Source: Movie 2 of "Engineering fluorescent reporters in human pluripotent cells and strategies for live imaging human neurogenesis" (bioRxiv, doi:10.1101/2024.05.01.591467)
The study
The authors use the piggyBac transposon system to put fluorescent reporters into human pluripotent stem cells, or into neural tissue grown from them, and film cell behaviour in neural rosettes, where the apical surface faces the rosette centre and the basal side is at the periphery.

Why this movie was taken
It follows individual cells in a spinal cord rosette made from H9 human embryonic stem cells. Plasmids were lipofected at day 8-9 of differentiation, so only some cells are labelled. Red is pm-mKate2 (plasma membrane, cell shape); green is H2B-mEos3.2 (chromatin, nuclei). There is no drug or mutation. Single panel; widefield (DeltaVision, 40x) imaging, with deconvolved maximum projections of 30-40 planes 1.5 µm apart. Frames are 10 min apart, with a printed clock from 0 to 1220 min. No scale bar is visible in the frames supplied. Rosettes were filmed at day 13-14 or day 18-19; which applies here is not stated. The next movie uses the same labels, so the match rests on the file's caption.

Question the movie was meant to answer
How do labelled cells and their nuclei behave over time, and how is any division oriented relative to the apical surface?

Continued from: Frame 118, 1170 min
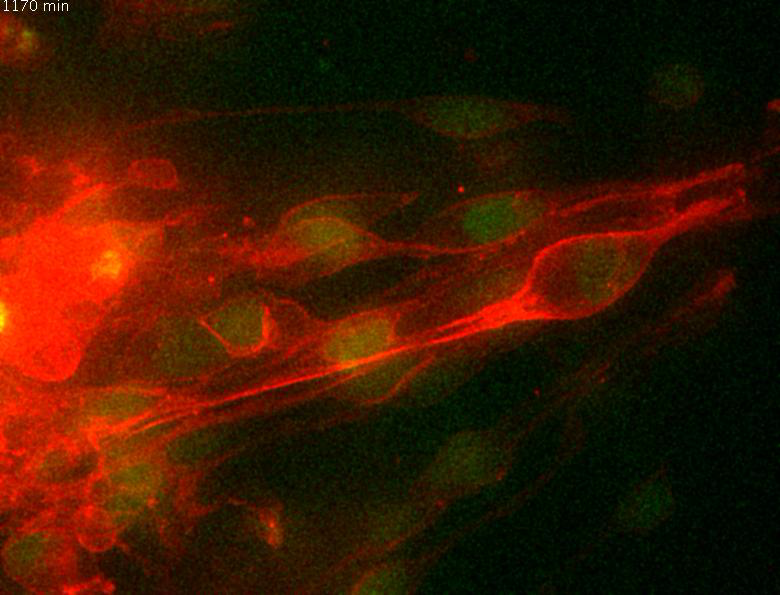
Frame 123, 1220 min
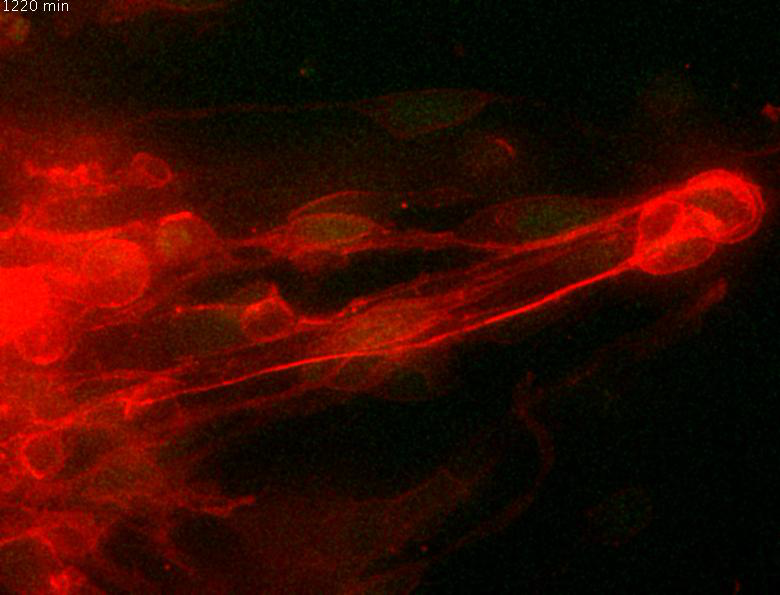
The progenitor in the main bundle divides at the apical surface, confirming that its earlier swelling was mitotic rounding. It draws in its apical stalk and becomes a sphere by 1190 min while its clumped H2B congresses. A metaphase plate is clear at 1200 min, and two round daughters have separated by 1210 min. The basal process persists throughout.

The plate lies within roughly 20° of the line of the process, predicting a near-planar division, yet the two chromatin sets at 1210 min are separated along a line only about 20° from that process. One daughter therefore lies almost directly basal to the other, as an asymmetric-type cleavage would place them. The apical daughter's H2B bar lies across the line joining the sets, so the spindle itself probably turned by some 45° within 10 min, although tilt in projection could contribute. The basal process meets the basal daughter but may continue across it, leaving inheritance unresolved. By 1220 min both daughters flatten, consistent with mitotic exit; H2B dims field-wide, so its loss there says nothing about chromatin.

The outlying bipolar cell's nucleus continues basally. At the periphery, a small cell with compact, then crescent-shaped H2B suggests another apoptosis.

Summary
Spinal cord progenitors span this rosette, with endfeet at the centre and basal processes at the periphery. Their nuclei shuttle along these processes, and labelled cells round up and divide apically. Interphase nuclei move in both directions past nearly stationary neighbours, so traffic is cell-specific and not tissue drift. Five labelled progenitors divide with visible chromatin separation: one in the main bundle (metaphase 130, anaphase 140 min), a second bundle cell (sphere 610-630, anaphase 640 min), the isolated cell (sphere 680, anaphase 700 min), the fan-edge cell (plate 830, anaphase 840 min) and a last bundle cell (plate 1200, separated sets 1210 min). A further fan cell reaches a plate-like stage at 80 min, but its outcome is unclear. Basal processes visibly persist through at least the two planar divisions and the last. Daughters of the first four re-elongate; in the first bundle pair and the isolated cell's pair one nucleus leads basally, and by 300 min both first-pair nuclei have left the apical zone. Cells without visible H2B probably divide across the lumen at 400-410 min and beneath the endfeet near 500 min, judged from outlines alone. Peripheral cells show chromatin collapse suggesting apoptosis, notably at 570-660, 720-820 and 1130 min. Which forces move the nuclei, and what fates daughters take, remain unknown.

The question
The movie answers this in part. Nuclear behaviour is clear: nuclei move apically before mitosis, sometimes with pauses or reversals (1070-1130 min), and return basally afterwards. Division orientation varies. At 140 min the chromatin parts at nearly 90° to the basal process, a planar division with the spindle parallel to the apical surface; at 700 min it parts at about 70°, close to planar. In the other three the sets part nearer the apicobasal axis, leaving one daughter more basal: within about 10° of the process at 640 min, about 30° at 840 min and about 20° at 1210 min. In the last, the plate at 1200 min had predicted a near-planar division. The movie thus shows both planar and strongly tilted apical divisions, but five cases in projection cannot establish their frequency, three-dimensional angles or any link to fate.

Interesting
1. Late spindle turning may set the final division's orientation: its plate (1200 min) and separated chromatin (1210 min) differ by some 45°, whereas at 830-840 min plate and anaphase roughly agree. Confidence is moderate, because projection tilt could mimic rotation. Test: image every minute in 3D with spindle-pole and apical junction markers.

2. Sister nuclei leave the apical surface at different times (170-300 min; after 740 min) even after planar or near-planar divisions. Unequal process inheritance could give one daughter a ready-made track. Staggering is fairly certain in these two pairs; its cause is not. Test: mark single cells sparsely, score process inheritance and departure, then follow daughters with progenitor and neuronal reporters, comparing planar with tilted divisions.

3. Peripheral cells repeatedly show H2B rims, crescents or fragments, often with shrinkage or signal loss, suggesting apoptosis concentrated basally. It could be developmental culling, or stress from lipofection or light. Confidence is moderate for some deaths, low for cause; one early candidate recovered a smooth nucleus by 200 min. Test: add a live caspase reporter and compare unimaged and untransfected rosettes.

